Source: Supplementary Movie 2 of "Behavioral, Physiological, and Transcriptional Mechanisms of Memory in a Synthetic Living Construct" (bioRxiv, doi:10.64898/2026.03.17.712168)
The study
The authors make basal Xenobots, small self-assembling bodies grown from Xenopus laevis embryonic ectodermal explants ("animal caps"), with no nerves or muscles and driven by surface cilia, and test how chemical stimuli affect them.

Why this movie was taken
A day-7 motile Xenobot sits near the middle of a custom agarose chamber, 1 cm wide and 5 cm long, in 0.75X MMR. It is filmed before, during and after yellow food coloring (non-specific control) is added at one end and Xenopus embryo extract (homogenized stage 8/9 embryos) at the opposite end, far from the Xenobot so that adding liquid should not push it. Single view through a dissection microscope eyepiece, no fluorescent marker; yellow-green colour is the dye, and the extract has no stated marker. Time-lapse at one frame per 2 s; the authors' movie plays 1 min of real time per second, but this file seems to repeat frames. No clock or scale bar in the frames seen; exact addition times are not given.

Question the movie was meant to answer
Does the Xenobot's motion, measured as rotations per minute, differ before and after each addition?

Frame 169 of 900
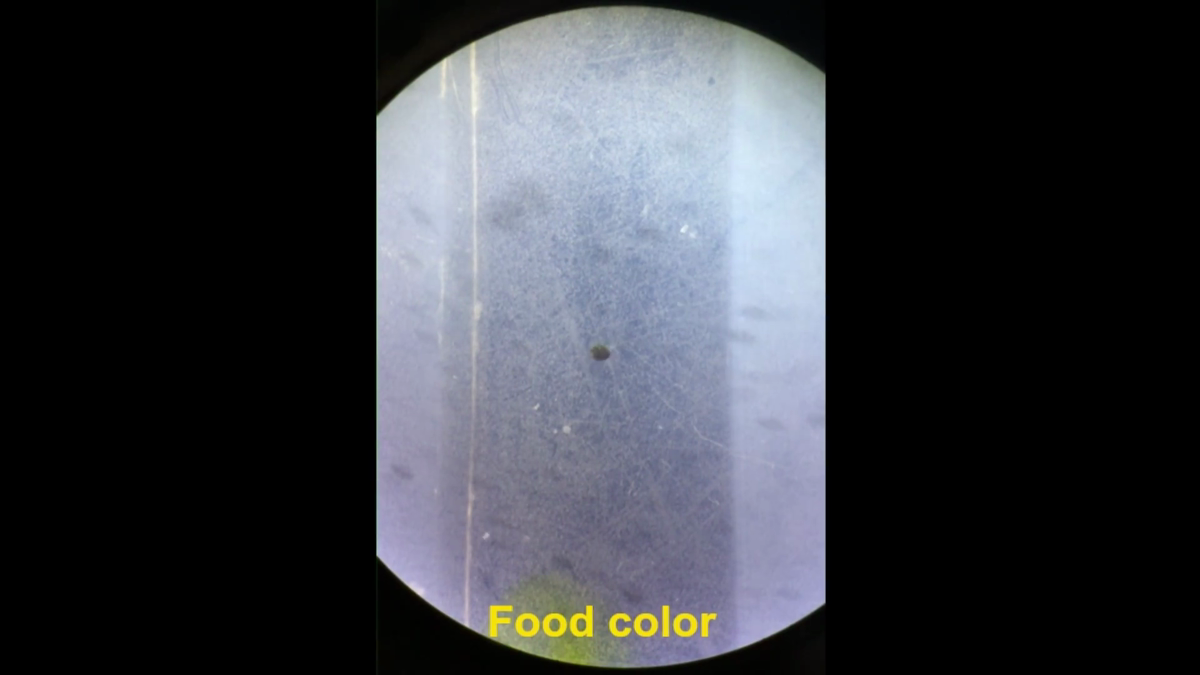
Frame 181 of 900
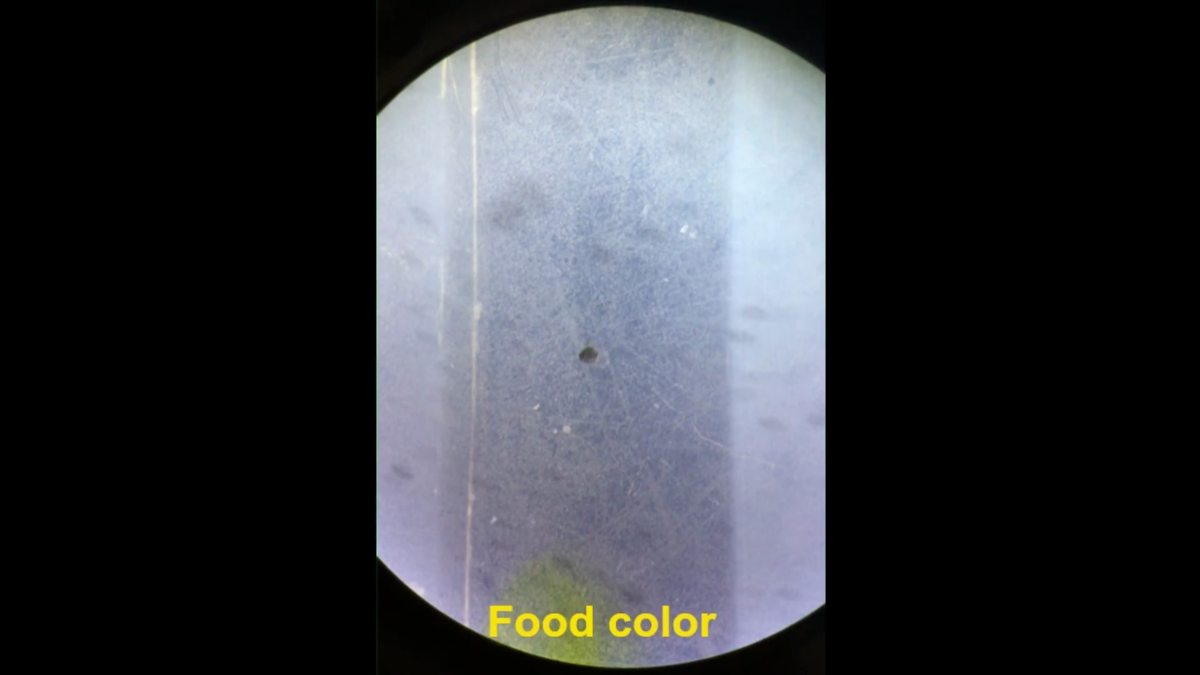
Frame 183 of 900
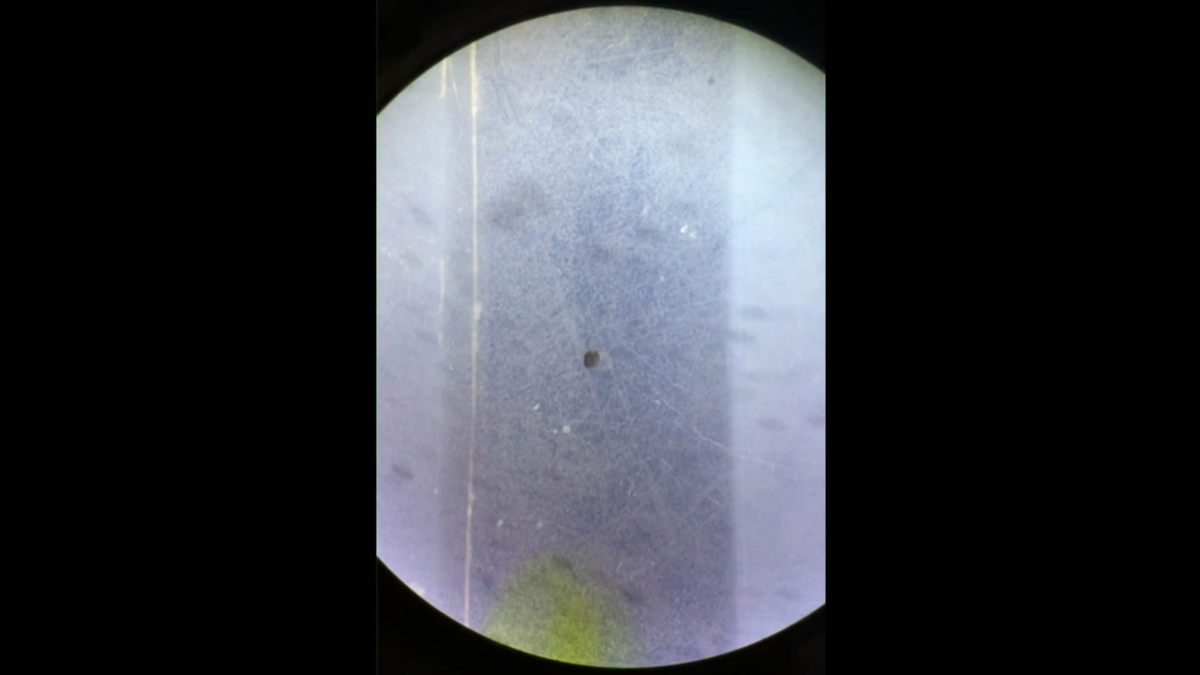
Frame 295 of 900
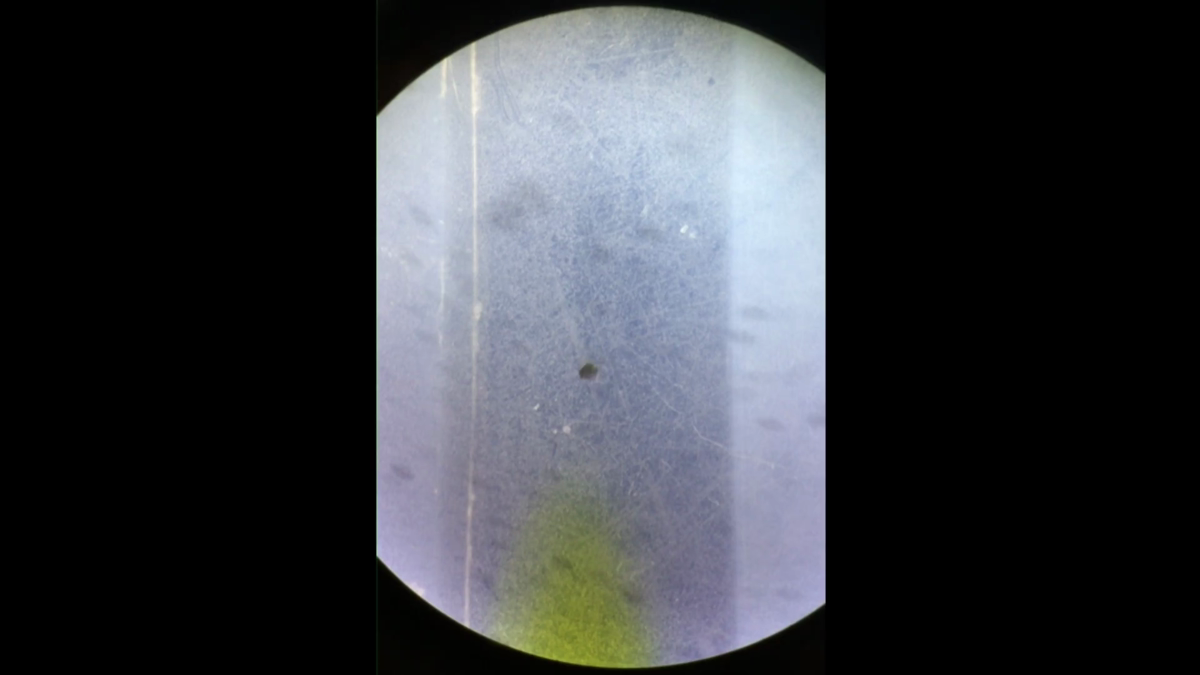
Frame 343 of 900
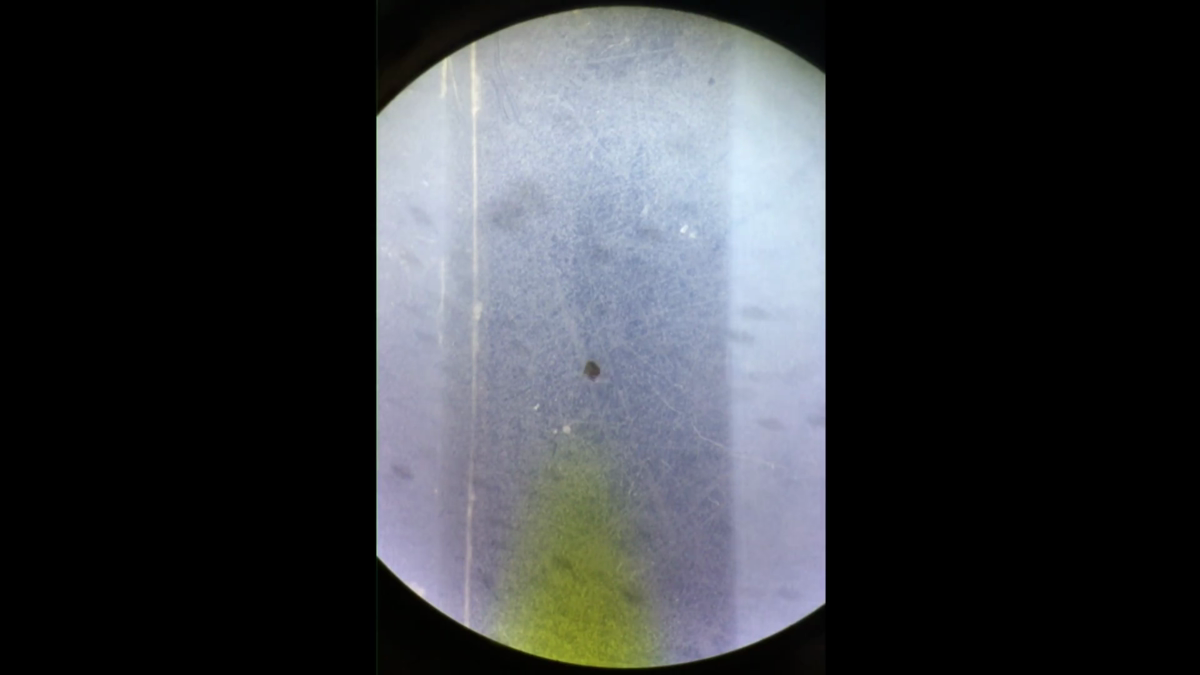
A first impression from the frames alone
Turning quickens smoothly from a flat baseline, starting near the remote dye addition and before any visible contact. Seen: about 1.45 rpm, flat over frames 9-150; then about 1.65 by frame 295, 1.7 by 343, 1.95 by 511, 2.2 by 699 and 2.5 at the end (2 s per frame, no repeats). The rise starts when the dye front is still 7-8 mm away and extract is absent, and it shows no plateau. The food coloring was meant as an inert control, so a plain before/after-extract average would credit extract with a trend already running. Inference: simple lamp warming should begin at lamp-on and tend to saturate, which fits poorly with a flat 5 min followed by an unsaturated ramp, though a late change in lamp or heat is not excluded. Other candidates are a fast-spreading dye solvent or ion, a mechanical cue from pipetting, or slow secretion (for example serotonin) that builds up once triggered. A nerveless epithelium that ramps its motor output for 25 min after a brief distant disturbance would be notable.

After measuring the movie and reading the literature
Xenobot sped up before the extract arrived
One spinning ball of frog skin cells began turning faster at about the time a control dye was dropped roughly a centimetre away, before the dye or the later embryo extract reached it; the cause is untested, and in the paper's eight dye-treated bots about half sped up and half slowed down.

What is missing comes first: no film here shows a bot for 30 minutes with no addition, with medium only, or with dye only, and no temperature log was found. The cause of this speed-up is untested, and the claim covers one bot in one movie.

A day-7 Xenobot spins in a trough while control dye is added at one end and, 5 minutes later, embryo extract at the other. Body angle and orbit, tracked in each kept frame, give the same curve: about 1.45 rpm before dye, 1.63 just before extract, 2.49 at the end. Leaving out a brief settling phase, the baseline is flat (0.000+-0.003 rpm/min from frame 25). The rise begins near frame 140 (range 120-160), and among 29 trial dates frame 150 gives the strongest upward break (t=3.0), while extract addition gives none that is significant (t=1.0). A straight line through the whole film is almost as good, so the break is modest. Dye is about 11 mm away at onset, 3.5 mm away when extract goes in, and touches near frames 361-377; extract comes later still. The first reader's observation therefore holds.

Does a distant event cause it? Evidence is divided. For a trigger: the timing, and 0 of 2 untouched bots ramp upward, though each was seen only about 5 minutes. One slowed, mostly while settling. Against a general trigger: in Fig 1G 4 of 8 bots rise and 4 of 8 fall after dye, by up to about 0.2 rpm, and this bot's +0.13 is inside that range. I favour, at about 40%, an individual baseline change that merges into the extract response. Handling and warming follow at about 20% each. Xenobots do respond to vibration, but in that work (PMC12015265) the effect ended with the stimulus.

The firmer residue is about method. Fig 1H 'Before' points match the pre-dye points of Fig 1G, and read off by eye they return p=0.0066 against the printed 0.0067. In this bot the extract effect therefore includes a rise already under way: the dye-period slope alone predicts 2.38 rpm near the end against 2.49 seen. This does not overturn the paper. Against approximate post-dye values 7 of 7 bots still rise (p=0.0055), and peak flow speed rises in 4 of 4 other bots (Fig 3G).

Seen: the curve, its timing, the distances. Not shown: trigger, mechanism, or how common it is. Long untouched and medium-only films with a thermometer would settle it.

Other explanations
(1) Mechanical or handling cue from pipetting: 20%. For: onset timing; related bots respond to vibration. Against: vibration response reverted after the stimulus and was linear/arcing, not faster rotation; 4 of 8 bots slow after dye; no jump in drift speed at 151. (2) Slow warming: 20%. For: smooth, no plateau; embryos are kept at 14 C; cilia speed up with warmth (established knowledge). Against: flat from frame 25 to 150, no clear lamp step; a 1.7-fold rise needs several degrees (inference). No temperature record found. (3) Change in floor, slope or depth as the bot moves about 165 px (about 6 mm): 10%. For: constant travel, about 4 then 9 px/min. Against: steady orbit radius. (4) Dye solvent or solute ahead of the visible front: 6%. Against: 3.5 mm gap at 297, diffusion about 1 mm in 5 min (inference), and half the bots slow. Surface spreading not excluded. (5) Uneven frame timing: 4%. Against: additions at exactly 5 and 10 min; every kept frame changes.

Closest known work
PMC12015265 (opened): day-7 basal Xenobots under vibration change from rotation to linear/arcing motion with higher peak velocity (N=7), then return to baseline. Same: nerveless bot whose motion changes without added chemistry. Differs: sustained stimulus, reversible, change of mode. PMC2654158 (opened): serotonin roughly doubles ciliary beat frequency in mouse trachea; shows only that such a mediator can act. PMC5532211 (not opened, search): mechanical stimulation releases ATP and raises beat frequency in airway cells; in the source paper ATP slows Xenobots. Left as new: a minute-by-minute rotation record in 1 bot, rising before contact and without a significant break at extract. No paper on such drift was found in 7 searches (abstracts only).

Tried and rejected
Not found: duplicated frames, clear lamp step at 151, orbit-radius change, jump at pipetting. Step models of rate fit worse than ramps. Dense-sample two-hinge fit (160, 400) was favoured, but residuals of the cubic fit are serially correlated (0.95), so per-turn fits and the placebo scan were used; that scan uses about 10 turns per test and 29 dates, so t=3.0 is modest. First dye-front script failed, redone. Third-moment phase mistracked and dropped. Withdrawn after a check: the claim that Movie 3's undisturbed drift matches this rise, since most of it is early settling; and the claim that the flat baseline was too strong, beyond the first 25 frames. Movie 3 after ATP is no time control: the bot stops.

